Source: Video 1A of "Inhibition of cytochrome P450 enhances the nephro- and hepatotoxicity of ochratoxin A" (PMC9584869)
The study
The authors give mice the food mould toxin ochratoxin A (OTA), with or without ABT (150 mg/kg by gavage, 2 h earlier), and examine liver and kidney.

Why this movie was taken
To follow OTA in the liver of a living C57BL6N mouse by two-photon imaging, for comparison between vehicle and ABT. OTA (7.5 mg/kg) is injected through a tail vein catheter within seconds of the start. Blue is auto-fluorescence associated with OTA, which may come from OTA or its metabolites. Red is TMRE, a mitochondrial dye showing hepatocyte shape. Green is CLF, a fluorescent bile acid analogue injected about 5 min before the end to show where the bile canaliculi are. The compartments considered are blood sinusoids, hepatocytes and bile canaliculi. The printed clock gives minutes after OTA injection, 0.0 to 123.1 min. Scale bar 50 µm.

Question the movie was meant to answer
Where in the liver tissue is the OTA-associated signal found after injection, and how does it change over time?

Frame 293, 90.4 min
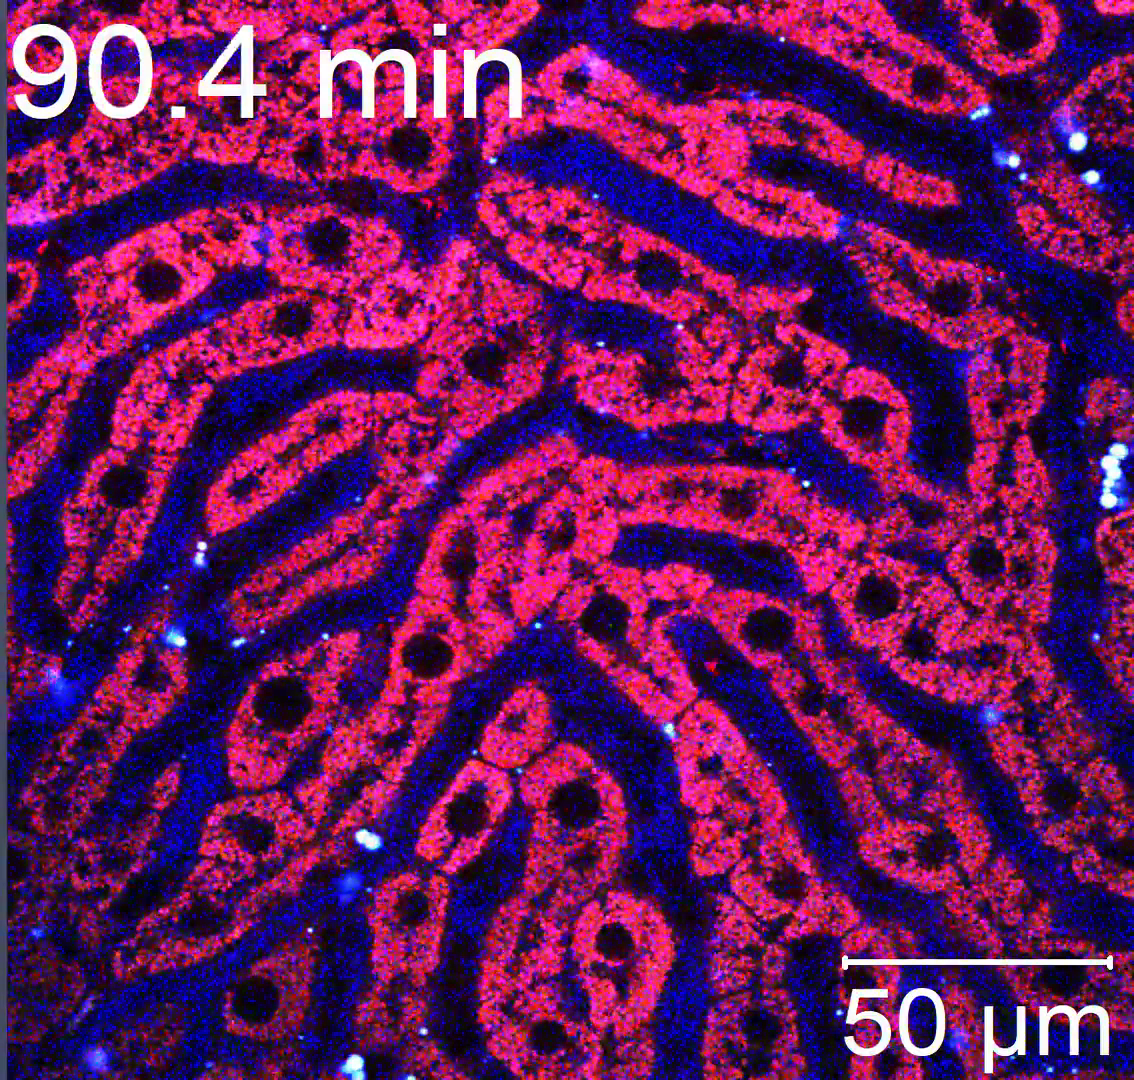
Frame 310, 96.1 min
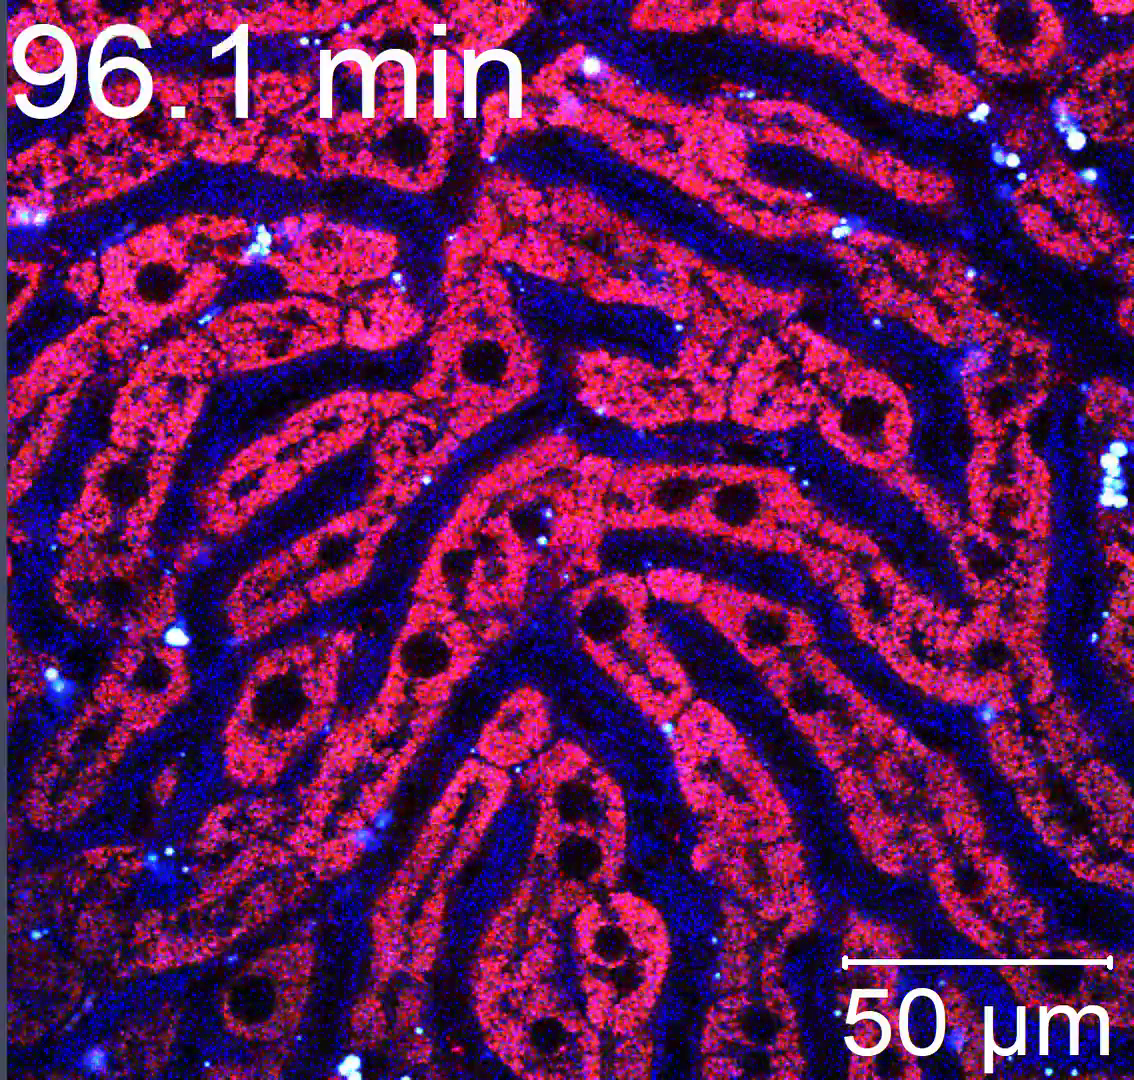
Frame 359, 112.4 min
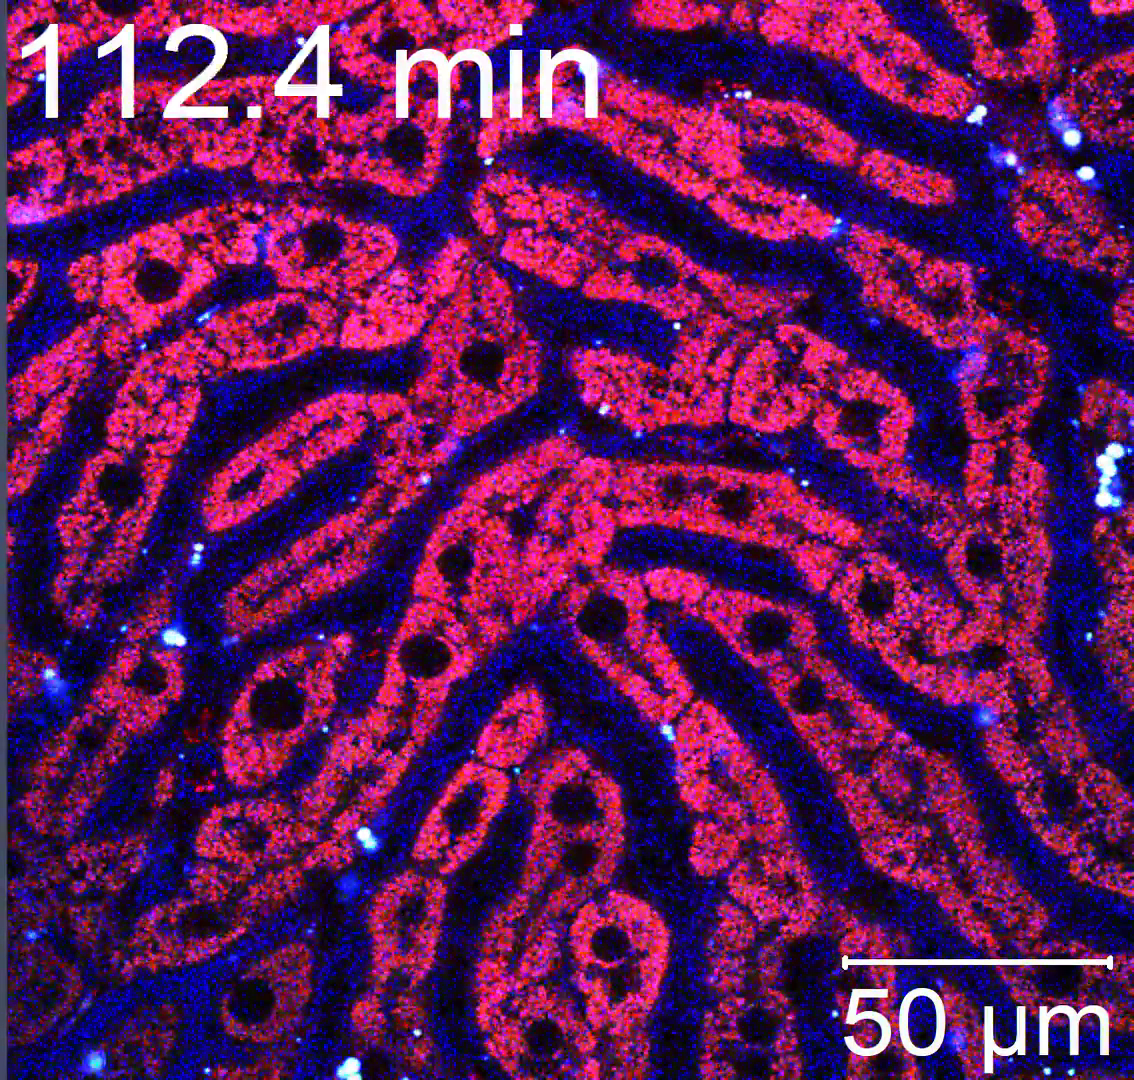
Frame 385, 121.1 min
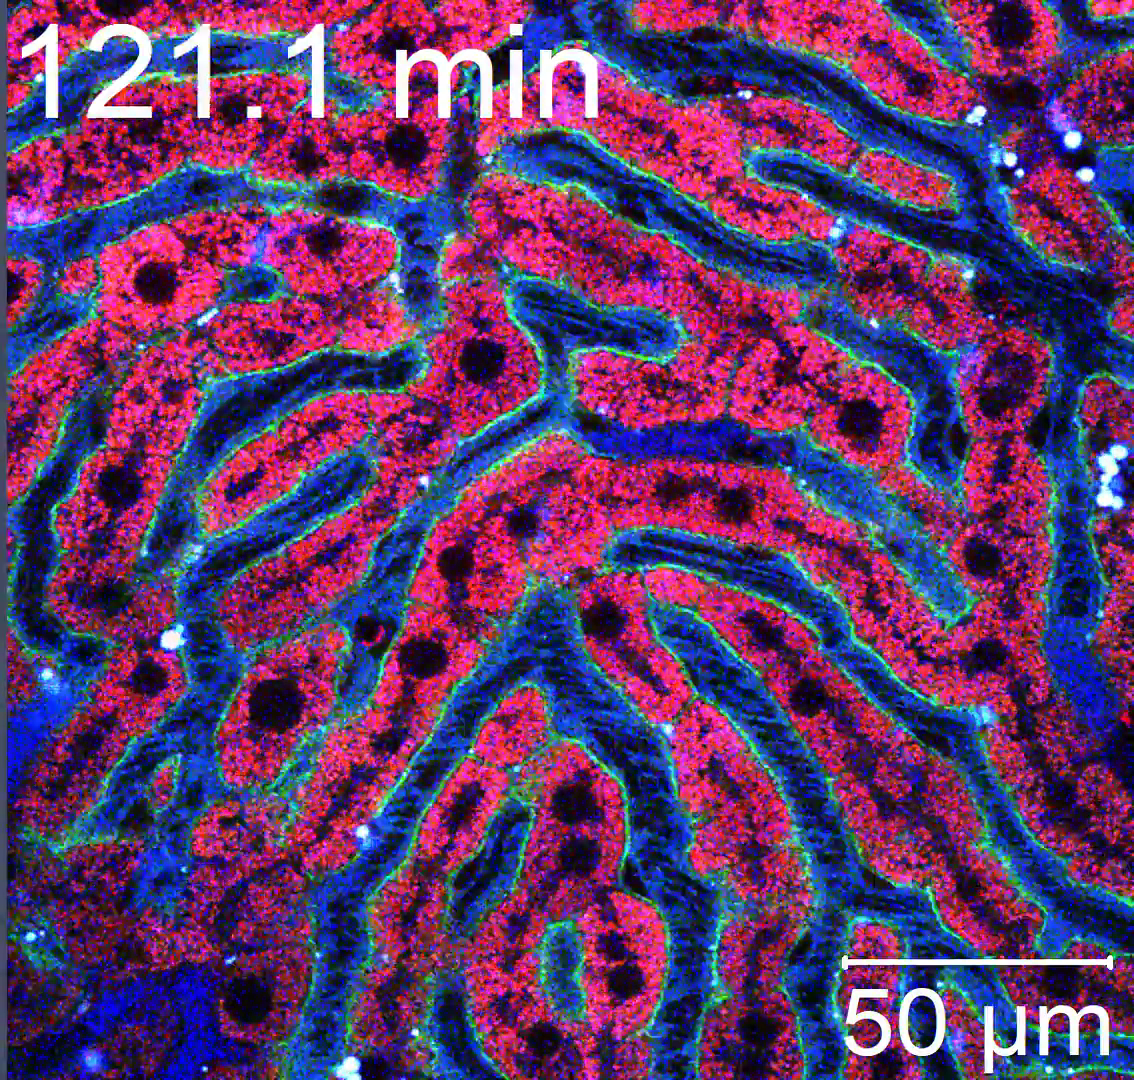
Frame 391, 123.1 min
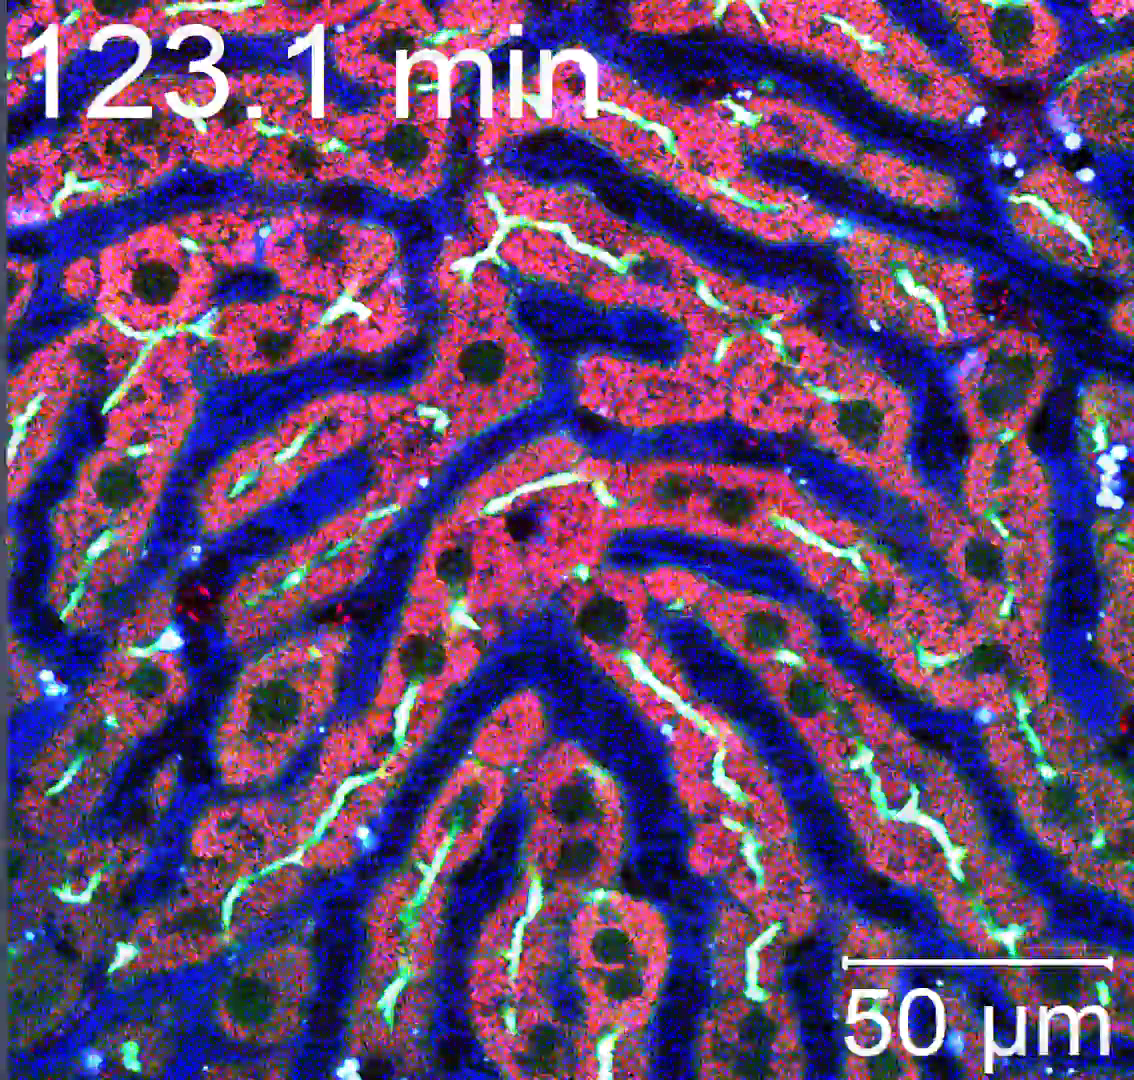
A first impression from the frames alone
OTA-channel signal also rises in sinusoid segments with little CLF, suggesting an OTA-rich front ahead of the bile-acid bolus. Seen: at 121.1 min most sinusoids carry CLF and a CLF rim, but a few segments have almost none. The central one is strongly and evenly labelled in the OTA channel, although the same branch looked much dimmer and dark-cored at 119.1 min. Inference: CLF overlap cannot easily explain a gain where CLF is nearly absent. These segments may hold the leading part of the injection, either OTA flushed from catheter dead volume or a plasma-rich, red-cell-poor front, and not simply old plasma. If OTA was flushed, the animal received a small unplanned second dose just before the canaliculi were mapped, and the last 2 min should not be used for OTA kinetics. The persistence of the raised signal while CLF leaves the blood fits this. Spontaneous red-cell exclusion in that branch is the main alternative.

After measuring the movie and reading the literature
Bile-tracer injection also brightens the blood's toxin signal
In both filmed mice the blue toxin-channel signal in liver blood jumped when a green bile tracer arrived two hours after the toxin and stayed raised; toxin flushed from the injection line is the likeliest cause but was not tested.

What could not be tested comes first: no mouse received CLF without ochratoxin (OTA), and the paper gives neither the CLF route nor the line volume. The cause of what follows is therefore inferred.

In these films blood plasma carries most of the blue OTA signal, which fades slowly for two hours. When the green bile-acid analogue CLF arrives, it rises again. In the main movie mean sinusoidal blue goes from about 73 to 112 display units at 121.1 min and stays near 110. Of 151 small sinusoid areas, 143 rise above their recent mean and 70 above everything seen since frame 300; sham onsets gave at most 6. Nuclei and hepatocytes still without CLF do not step, so the instrument did not change.

CLF leak into blue is real. Its upper bound, from cells filling with CLF, is 0.4. Subtracting it leaves 24-30 units, about 38% of the first OTA rise. Plasma CLF then halves while blue barely falls. The second movie repeats the step, with 21-31 units left, although only 27 of 90 areas pass their late maximum.

The reader's narrower claim concerned segments with little CLF. Two of three named places rise. The lower-left vessel reaches 110 against a late maximum of 91, one frame before green arrives. The central branch reaches 135 against 103, but was as bright early in the movie. The lower-right one does not rise. In the second movie 0 of 3 CLF-poor areas pass their maximum, and blue gain follows CLF gain in both movies at onset. So a front of OTA ahead of CLF rests on one vessel in one movie. Removal of CLF by upstream hepatocytes, while bound OTA flows on, would look the same.

OTA pushed from unflushed tubing best fits the timing, the lasting rise and the similar size in two mice (about 55%). The group's earlier protocol used one catheter for toxin and CLF. Against it, a third of a dose is large for a dead volume. A blue component of the CLF injectate, or a change in OTA fluorescence, stays open.

The passages read do not mention the step, and Fig. 7 stops at about 120 min, so the published kinetics are untouched. A drug flushed from a shared line by a second bolus is already known in patients (PMC3559524). The lesson is modest: in these two videos, frames after CLF should not be used for OTA kinetics. CLF alone, or through a fresh line, would decide.

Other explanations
1. For the CLF-poor segments only: hepatocytes upstream remove CLF while bound OTA passes on, or the vessel is fed late. About 45% for the spatial pattern. It needs no leading front, but does not make the field-wide step.
2. Another blue plasma-bound component of the CLF injectate, or OTA fluorescence changed by CLF or its vehicle: about 22%. Albumin enhances OTA fluorescence (PMC6162703), so simple displacement should dim plasma. Untested.
3. CLF leak as the main cause: about 10%. For: spatial correlation with CLF at onset. Against: in the main movie green gain falls from 36 to 15 while blue gain goes only from 38 to 35. Leak is a real contributor, and the likely source of blue in canaliculi after CLF.
4. Red-cell exclusion as the main cause: about 8%. It may explain the central branch. Against it for the field: 70 of 151 tiles pass their late maximum against at most 6 in sham tests, and red-cell streaks remain.
5. Gain, laser, focus or splice: below 5%; nuclei, unlabelled hepatocytes and clock are unchanged.

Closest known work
Nearest by mechanism: PMC3559524 (opened), residual adenosine in a shared line flushed by a later gadolinium bolus; significant bradycardia in 27 of 105 patients against 0 in controls. Same proposed event; different drug, species and readout. It already establishes the principle.
Nearest by experiment: PMC8166722 (passages opened), same group, OTA and aflatoxin, toxin and CLF by one tail vein catheter; no CLF-linked toxin-channel rise in the passages read.
PMC9525345 (passages opened): OTA plasma plateau in wild-type mice; no CLF step found.
PMC8636567 (passages opened): marker residue in a cannula despite flushing; contaminates sampling rather than dosing.
PMC6162703 (passages opened): albumin raises OTA fluorescence.
Left as new: only the measured step in these two videos.

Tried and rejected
Automatic CLF-poor mask missed the central branch; replaced by a polygon. A first central mask was mostly vessel edge (458 px, blue 88 against late maximum 84) and was not used. A per-frame whole-movie script gave no output. Within-frame blue-green slope was not used as leak, since red cells exclude both signals. Absolute green was not compared between movies, because pre-CLF green differs (hepatocytes 33 v 9). A one-frame OTA lead in the second movie (80.0 against 66.3 ± 4.2) was rejected: 5 of 50 sampled frames from 250 on were as high and only 3 of 90 tiles passed their maximum.

